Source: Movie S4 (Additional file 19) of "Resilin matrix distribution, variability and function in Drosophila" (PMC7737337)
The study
Resilin is an elastic extracellular protein matrix in the insect cuticle. The authors map GFP-tagged Pro-Resilin in Drosophila melanogaster and lower or mutate pro-resilin (ubiquitous RNAi with da-Gal4, or Crispr/Cas9) to test what it does in the adult fly.

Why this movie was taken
It belongs to the behavioural description of adults with reduced pro-resilin expression (RNAi). Two adult males are kept in a small vial or well that prevents flight, one higher and one lower in the picture at the start. According to the methods, such behaviour films were made with a DigiMicro 2.0 digital microscope in a well plate with filter paper and dry yeast. It is a single-panel, ordinary colour view; there is no fluorescent marker. The caption does not give the genotype of each male; the text cites the movie for pro-resilin RNAi flies, so whether both are RNAi flies is unsure. No clock, frame interval or scale bar is given, and many frames are repeats.

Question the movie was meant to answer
How does each of the two males hold its body and wings during the recording, and does this stay the same or change in either fly?

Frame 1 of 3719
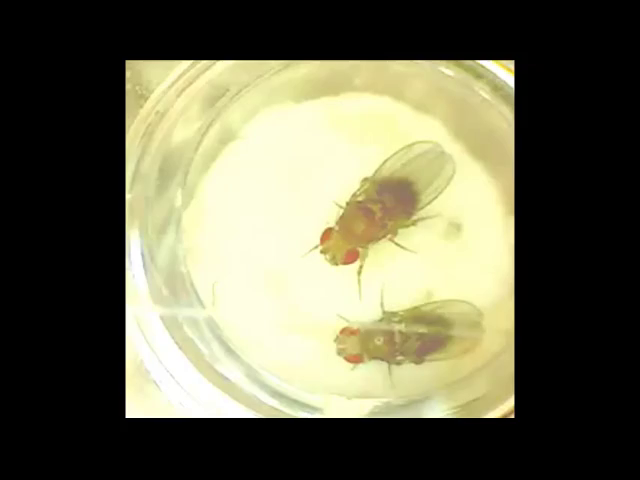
Two adult males stand at rest, and the system to watch is the cuticle-and-muscle machinery that holds each body up and each wing in place. A fly's wing has no muscles of its own. Muscles in the thorax move it through small hardened plates at the hinge, which are joined by flexible cuticle. Folding the wings over the back and holding them there depends on small steering muscles and on the hinge's own elasticity. Resilin, made of cross-linked Pro-Resilin chains, stretches and recoils with little energy loss, and in insects it is known from wing hinges, wing veins and leg joints. Reduced pro-resilin could therefore make the wing's resting position less stable or weaken body support, although a postural change could also come from muscle, nerve or poor general health.

For now both males hold a broadly normal resting posture. Each has its back toward us and its legs spread to the sides as if bearing weight, with the wings folded backward over the dark-tipped abdomen and reaching past it. The upper male's wings lie closely overlapped; the lower male's are also folded, though a reflection blurs their exact alignment. Neither wing posture reveals genotype, and one frame cannot show whether either fly can keep it up.

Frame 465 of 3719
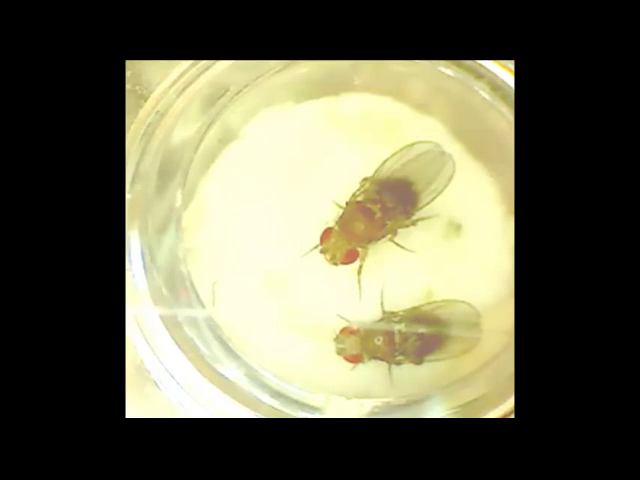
Both males stay in a static rest, each keeping its feet on the same footholds, its body axis unchanged and its wings folded back over the abdomen. Neither fly walks, grooms or extends a wing, and the slight differences at the lower male's wing margin are too small to count as a wing movement.

Standing still is not mechanically idle. In insects generally, slow leg motor neurons keep up a low muscle tone that, together with passive joint stiffness, resists sagging, and folded wings need little active force once the hinge plates are seated. Both males probably rely on this here, so neither shows a failure of body support or a drifting wing over this stretch. The stillness tests resilin only weakly, because the hinge is not being stretched and released. With repeated frames and no clock, it also cannot show how long the posture was really held.

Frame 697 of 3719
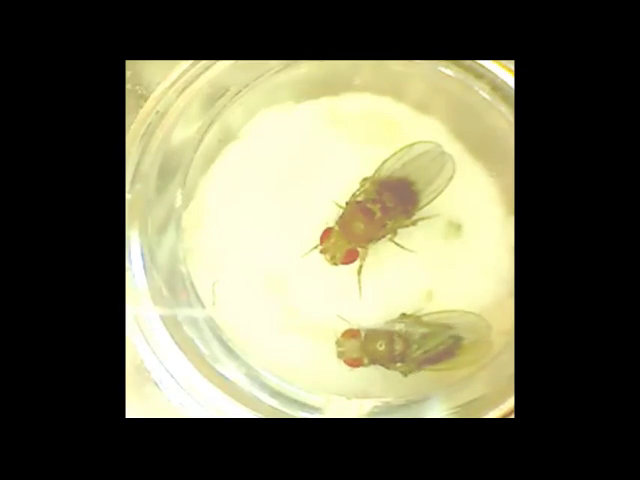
The lower male breaks its rest with an abrupt change of posture, after holding still through most of this interval, while the upper male keeps its footholds and wing fold unchanged. The lower male draws in the middle legs that had been spread to either side, and its abdomen and wing tips now reach farther back while its head hardly moves. Its body has probably changed pitch or the abdomen has extended, since a rigid shift would carry the head along.

Dark, slender bars now slant across the abdomen from the sides of the thorax. They may be hind legs drawn inward for grooming, or wing folds and veins seen at a new angle; no sweeping stroke is visible to decide. Other *Drosophila* groom abdomen and wings with the hind legs, which can press on folded wings. Here both wings stay folded backward, so the hinges keep them near rest despite the movement. The change could equally be a resettling of stance, and does not by itself indicate weak support.

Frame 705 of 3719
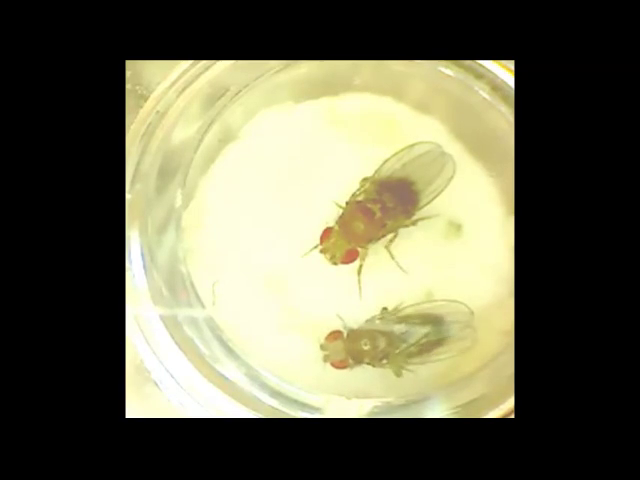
The lower male takes a short step forward and turns slightly, so its earlier change of posture leads into locomotion. Its head and thorax advance together by a small fraction of a body length while its rear swings toward the upper male. Most of this is one abrupt change, followed by a smaller advance, so the legs can still shift the body, although the individual steps are not resolved.

Its wings travel with the body and stay folded, but the tips now show a notch between them, probably from slight parting or body roll. The hinges therefore hold the fold through this small disturbance, a modest test compared with flight. Bent, knee-like segments now stick out beside both wing bases, and the slanting bars run from them toward the tip of the abdomen. The bars are therefore more likely hind legs held over the abdomen, perhaps for grooming, than wing veins, though no stroke is resolved.

The upper male replants one middle leg farther from its body, with no visible shift of trunk or wings. This is probably a stance adjustment, with the other legs keeping the body supported.

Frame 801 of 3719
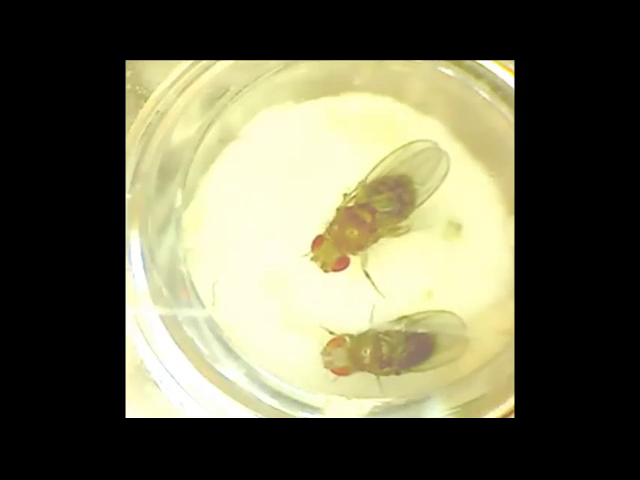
The lower male returns to a weight-bearing stance, while the upper male draws its hind and middle legs in at the end. At first the lower male still has bent legs beside both wing bases and slanting bars over the abdomen. As those legs unfold and the middle legs spread again, the bars withdraw from the abdomen tip and the dark abdomen shows clearly. Bars that vanish with the leg change strengthen the reading of hind legs held over the abdomen, probably in grooming. Its wings then settle into a narrower, closer fold, as expected if the hinges recoil after leg pressure, though steering muscles could do the same.

The upper male repeatedly repositions one middle leg, then late on shifts slightly forward and tucks its trailing hind leg against its side. Paler streaks now cross its abdomen, so it may be starting the same grooming, though no stroke is resolved. Its wings stay overlapped, and neither male shows a collapse of body support.

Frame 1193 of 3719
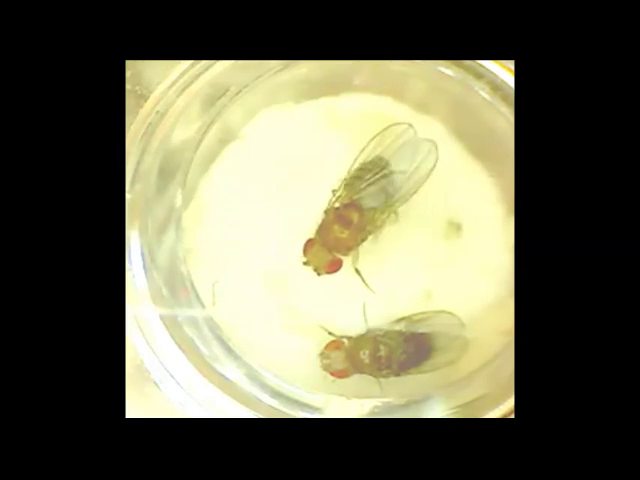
The upper male opens its wings and brings them back, the first large hinge movement so far, probably as part of wing grooming. At first, with legs still tucked and bars over its abdomen, its wing tips part a little and then close again. The legs unfold and it stands with the abdomen clear. Its hind legs then come up beside and across the wings, supporting the earlier grooming reading. Next, both wings part to bare the banded abdomen, the wing nearer the lower male swinging much farther out and then briefly vanishing beside the abdomen, where a leg-like bar sticks out past its tip. A hind leg is therefore probably pushing or sweeping that wing, while steering muscles may help open it. One-wing courtship display is less likely, since the male does not face its neighbour.

By the end the wings point backward again, but their tips remain parted and bars still cross the abdomen, so grooming may continue. The hinge permits both opening and return; elastic recoil and muscle cannot be separated here.

The lower male stays still throughout, its wings folded but with tips a little parted.

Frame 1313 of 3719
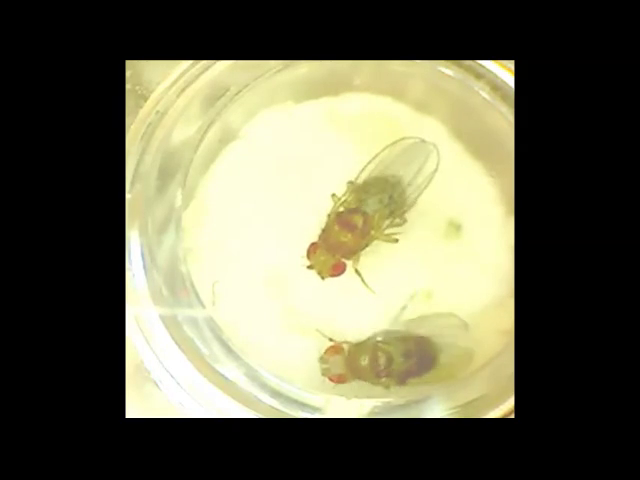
The upper male goes through a second cycle of wing opening and refolding, so its hinges permit this excursion repeatedly, and this time it probably works mainly on the far wing. Its wings first close over the abdomen while the legs beside them keep changing position. Both wings then part and uncover the banded abdomen. The wing nearer the lower male stands out to the side, flat and clear, while the far wing turns edge-on and is almost lost from view beside the abdomen, as if twisted or pressed down by a hind leg. The wings come back with a further blur, parted tips and a hind leg tucked beside them, and end closely overlapped. Leg movement before and after the opening strengthens the grooming reading, and a front foot that stays planted shows the body is still supported. Leg push, steering muscles and elastic recoil probably share this work, so a full return does not prove that resilin is normal.

The lower male breaks its stillness partway through with a small step or turn that replants its wall-side legs, then stands again with its wings folded. At the end it draws in its far-side leg, and the leg facing its neighbour points rearward beside the near wing. That wing now lies farther out than before, perhaps from a step, a body roll or the start of grooming; blur leaves this open.

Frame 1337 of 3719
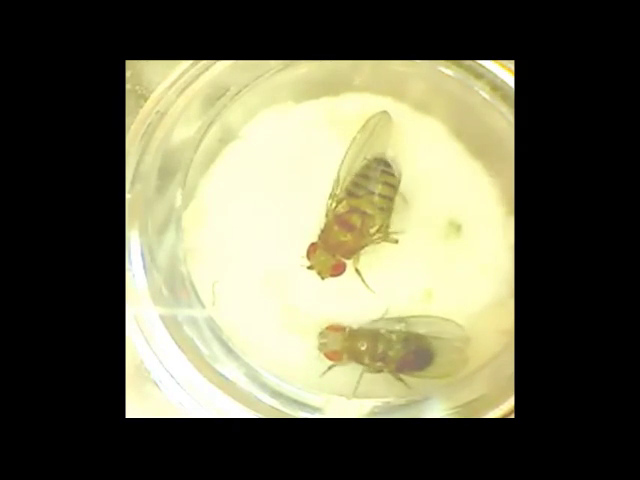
The upper male enters a third wing opening, in which its two hinges act independently and its abdomen takes part. Its hind legs first shift beside the wings and the wing tips separate slightly. The wing facing its neighbour then swings out fast enough to blur, while the other stays pointed backward. By the end the moving wing is no longer out to the side, and only a faint curved edge remains beside the abdomen. The wing has probably been twisted edge-on or pressed down by a hind leg, but its return to the fold is not seen. The banded abdomen bends away from that wing, probably giving the leg room to sweep. Thorax, head and planted foreleg hardly move, so the remaining legs support an active, localized grooming movement.

The lower male's parted wings draw closer early on. It later extends several legs on its far side and shifts toward its neighbour, with some body roll likely. Its renewed stance argues against loss of support after the earlier leg withdrawal.

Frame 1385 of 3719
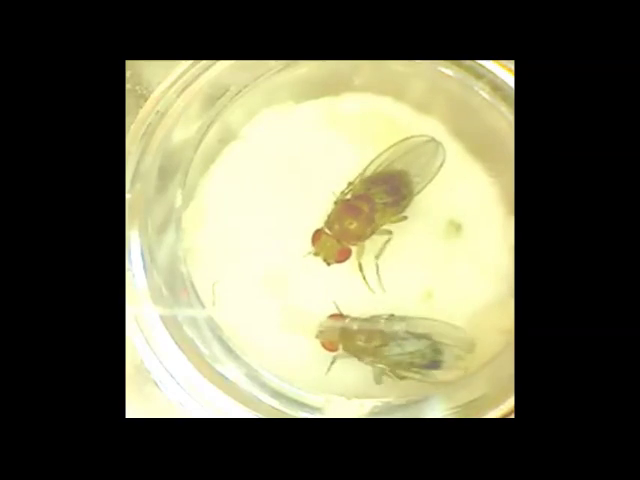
The upper male completes its third wing-opening cycle and goes back to standing, so its hinge again recovers from a large displacement. The wing facing its neighbour first shows as a faint, deformed membrane beside the banded abdomen, with a leg tip projecting past it, which supports the idea that a hind leg was pressing it down. Both wings then return over the abdomen with parted tips and soon overlap closely, while the legs are still working beside them. The fold is therefore regained before the legs let go, so leg guidance, muscle and elastic recoil may all contribute. Finally the bars clear from the abdomen and a middle leg reaches down and forward beside the foreleg, probably resuming support.

The lower male reaches a foreleg out toward its neighbour, then turns and rolls slightly. Its trailing legs draw in, and a pale sheen and slanting lines cover its abdomen, much as in the upper male during grooming. It is probably starting to groom, with wings still backward.

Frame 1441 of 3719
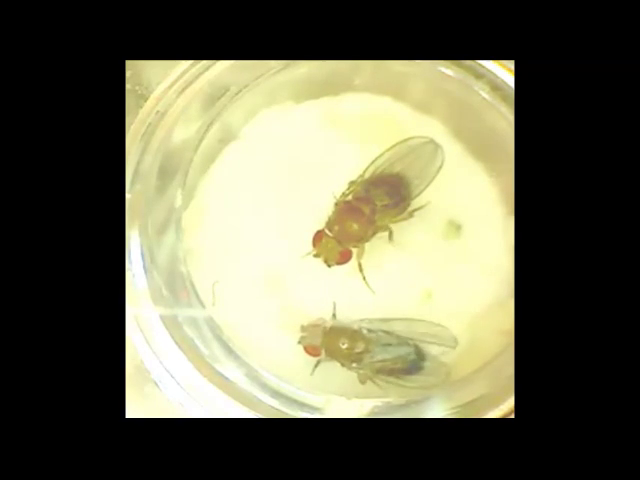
The lower male walks a short way forward and then parts its wings further, while the upper male keeps its wings folded and works one middle leg. Early on, a leg of the lower male stretches back along the wing facing its neighbour while that wing blurs, which looks like a sweep of the wing. Midway, the male places middle legs out to both sides as its body advances, then draws them in again. Its foreleg toward the neighbour stays extended, probably helping to carry the body. Slanting bars, probably hind legs, lie over its abdomen as the notch between the wing tips widens into a wedge, the wing facing its neighbour separating most clearly. This is a partial, sustained opening rather than the upper male's fast outward swing. Hind-leg pressure during grooming is the likeliest cause, though hinge muscles or a weakly held fold could contribute.

The upper male's middle leg, which I took to be resuming support, instead swings back toward the trailing hind leg and down repeatedly, ending tucked. The two legs may be rubbing clean, while the foreleg stays planted and the wings overlap, so leg movement alone does not disturb its fold.

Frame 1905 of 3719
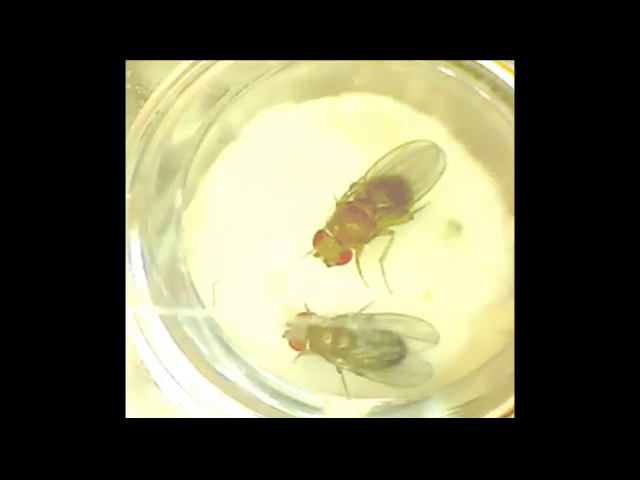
The lower male keeps grooming with its hind legs, tilting its abdomen and wings twice toward its far side and parting the wings again after each tilt. During each tilt its abdomen bends toward the vial wall, the wing facing its neighbour covers the midline and the far wing is hard to trace. Bent legs beside that far wing make one-sided hind-leg grooming likely, though body roll adds to the effect. Between the tilts the work moves to the other side: the wing facing its neighbour swings well out and comes back, with a bent leg at its base and a leg reaching along it, so this excursion is probably a leg sweep.

The male ends farther forward with middle legs spread to both sides, yet its wings still form a clear wedge. After its earlier grooming the wings closed when the legs spread, so this parting weakens my view that hind-leg pressure alone explains it. Steering muscles or a less secure hinge fold may contribute, but slanting lines over the abdomen mean hind legs could still be there.

The upper male's trunk and overlapped wings stay steady. Its middle leg, at rest for the first half, then reaches out and bends back several times, probably to rub or reset its stance, and ends extended beyond the foreleg.

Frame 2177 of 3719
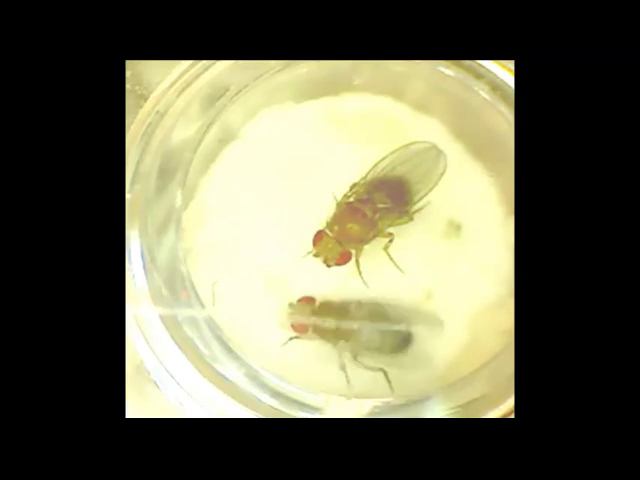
The lower male keeps grooming with its wings apart, then abruptly shifts and probably rolls toward its neighbour. Slanting bars first converge at its abdomen tip while a middle leg on the wall side stays planted. Hind legs meeting over the abdomen would explain this, so the wedge I partly attributed to a weak hinge fold fits hind-leg contact again. Next the wings part more widely and uncover the dark abdomen tip, which bends toward the wall and stays there beside folded leg segments, as expected if the abdomen is being brought within reach of one hind leg.

The closing movement is fast enough to blur body and wings. Two wall-side legs are now extended, probably pushing or bracing the trunk. The far wing cannot be traced, so whether the fold is regained remains open.

The upper male draws its outstretched middle leg back into a bent stance early on, then holds still, wings overlapped. The two males' wing postures therefore differ for now, but active grooming could account for that without a resilin defect.

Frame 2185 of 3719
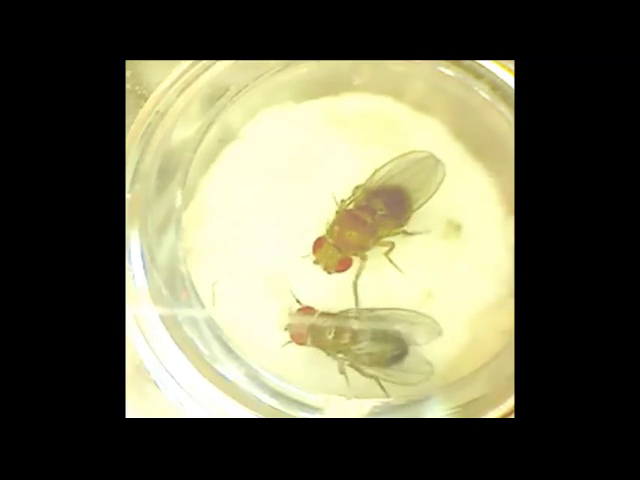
The lower male comes out of its fast roll with both wings held apart, and the upper male reaches a foreleg across to it. The lower male's far wing, untraceable in the blur, now lies out beside the abdomen on the wall side. The two wings form a wide V with the dark abdomen tip between them, so the fold has not been regained. Two wall-side legs still brace the body. The longer one, probably a hind leg, crosses the far wing and could be propping it, but no leg visibly presses on the near wing, although pale streaks over the abdomen could hide one. Active wing spreading by hinge muscles, or a less secure fold, therefore becomes more plausible for the near wing than grooming pressure alone.

The upper male shifts slightly toward its neighbour, extends a hind leg outward and straightens its foreleg until the foot overlaps the lower male's wing base. Fly forelegs carry taste receptors, so this may be a social tap or simply a step; contact is not certain. The lower male's fast movement began before this reach was visible, so touch need not have triggered the spread. The upper male's wings stay folded.

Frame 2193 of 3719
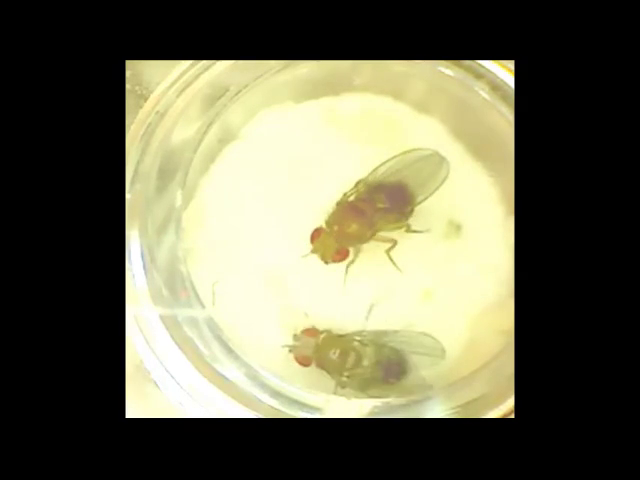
The two males separate abruptly. The lower male sidesteps toward the vial wall, carrying head and trunk together by roughly a fifth of a body length, while the upper male pulls back its reaching foreleg and retreats slightly. Both changes appear in the same step and the flies then hold their new positions, so touch by the foreleg may have triggered an escape-like sidestep; contact is still unproven. The lower male's leg now extended toward its neighbour could have pushed its body away or kicked, but neither action is resolved. It can still produce a fast, coordinated leg thrust.

Its wings stay spread through the move. The near wing lies well off the abdomen, leaving the dark tip bare, and the far wing shows only faintly along the wall. The spread therefore outlasts the disturbance, and no hind leg visibly holds it. Fighting *Drosophila* males are known to use wing threats as visual displays (PMC7840567), and an active threat or a poorly seated hinge could each explain this. The upper male's wings remain folded throughout its retreat.

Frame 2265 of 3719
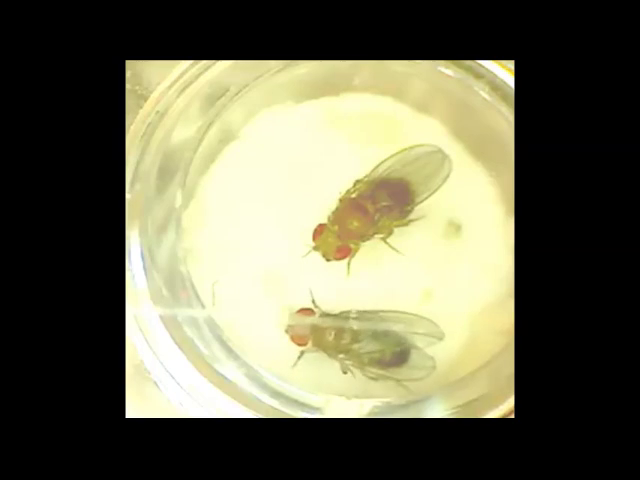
The lower male moves its near wing while braced beside the wall, then comes away from the wall without regaining a closed fold. That wing blurs twice while the thorax stays comparatively sharp, so the hinge is moving the wing relative to the body. Flicks by steering muscles or brushing by a hidden hind leg could both do this. Between these movements the wing settles again as a separate, backward-pointing blade, and later it lies farther over the bent abdomen.

The male then shifts toward its neighbour and levels its body, with forelegs planted to both sides. Both wings now form a fairly even V around the dark abdomen tip, so roll or wall contact alone does not explain the parting. A hind leg beside the far wing may still push on it, but none visibly holds the near wing. Sustained muscle action or an insecure hinge fold therefore remains plausible.

The upper male draws in its middle and hind legs with a small early shift, then stands still, its wings overlapped.

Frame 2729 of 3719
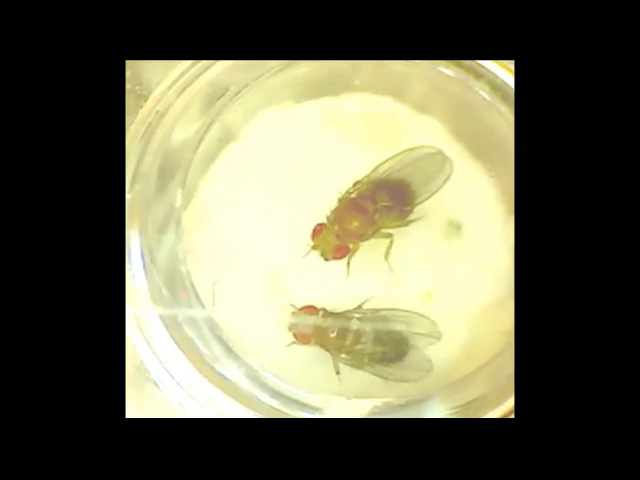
The lower male spends most of this stretch grooming both wings, then stands with them parted. Bars that are probably hind legs cross its abdomen, and a hind foot sticks out past the far wing. While the abdomen bends toward the wall, the near wing is bent and blurred and then swings well out. Later the abdomen comes back toward its neighbour and bares its bands, while the far wing is repeatedly turned down and outward, at times with a leg lying across it. Abdomen, legs and wing work together on one side and then on the other, as in the upper male's bouts, so hind-leg sweeps probably explain most of these openings. Between them the wings draw in until only a small notch separates their tips, so the hinges are not blocked against inward movement.

At the end its middle legs are planted on both sides, the abdomen lies more centrally between the wings, and no hind leg visibly holds either wing, yet the V remains. Grooming pressure explains this final posture poorly; sustained steering-muscle activity or a hinge that no longer settles into the fold fits better. Loss of Pro-Resilin is known to give *Drosophila* a held-down wing posture (PMC9539844), so reduced resilin could contribute, but genotype and muscle activity are unknown.

The upper male swings a middle leg out toward its neighbour and bends it back many times, perhaps rubbing legs or testing its footing. Its trunk stays supported and its wings remain overlapped, so the difference between the males persists.

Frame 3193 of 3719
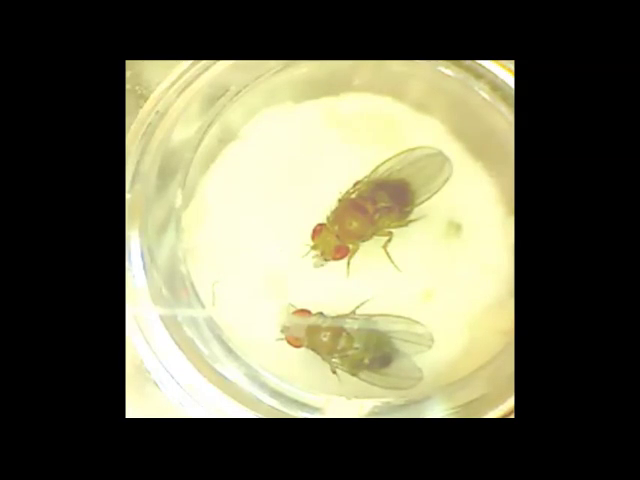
The lower male now rests with its wings parted, and even a wing flick does not change this. Once, both wings blur together while the thorax and the planted legs stay sharp, so the hinge muscles probably drive a brief stroke, with no sweeping leg in sight. The wings then come back to nearly the same V. Soon afterwards its body advances slightly and turns, the near wing blurs faintly once more, and the male then stands almost still. Its abdomen bends toward the wall, as the dark tip moves toward the far wing, and its wall-side middle leg ends up closer to the body while the leg toward its neighbour stays extended.

Wings that are moved and let go should stop where hinge elasticity and muscle tone balance. Here that balance seems to lie at the V and not at the full fold, which active grooming explains poorly. Tonic steering-muscle activity or a hinge that rests outside the full fold fits better; reduced resilin remains only one possible cause. Repeated frames leave the true duration unknown.

The upper male straightens its bent middle leg early, then keeps its trunk and overlapped wings unchanged. At the very end a pale structure appears beneath its head, probably an extended proboscis, though a fluid droplet at the mouth is possible. Its mouthparts can thus move without disturbing wing or body support.

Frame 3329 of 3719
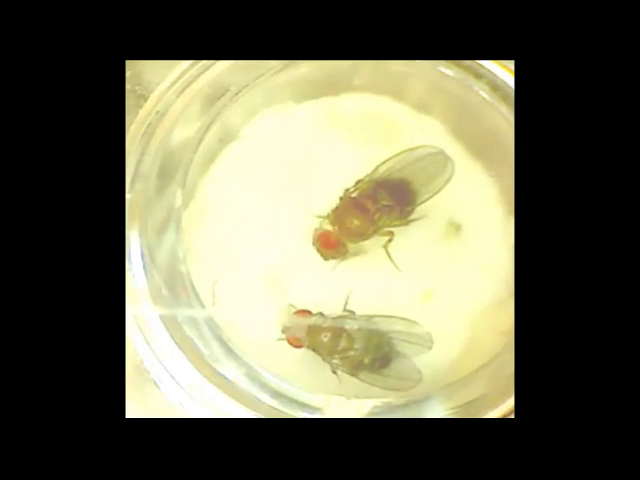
The upper male pumps its mouthparts out and in, then probably starts to groom its head, all without disturbing its wing fold. The pale structure withdraws, reappears longer with a lobed end and withdraws again, so it is more likely the proboscis with its labellum than the fluid droplet I left open, though flies can also draw a droplet back in. The head then rolls abruptly at the neck until one eye faces up, and the foreleg that had been planted lifts and blurs beneath it. The head levels for a moment, with forelegs showing ahead of the face, and rolls a second time. In *Drosophila*, neck muscles turn the head so that the forelegs can sweep the eyes and mouthparts, which fits here. The bent middle leg keeps its foothold and the trunk stays steady, so the other legs carry the body.

The lower male keeps its V throughout. Only late does it lift and swing forward the middle leg facing its neighbour, with a slight shift of the abdomen. The wings do not close with this, which again favours a sustained hinge posture over grooming pressure.

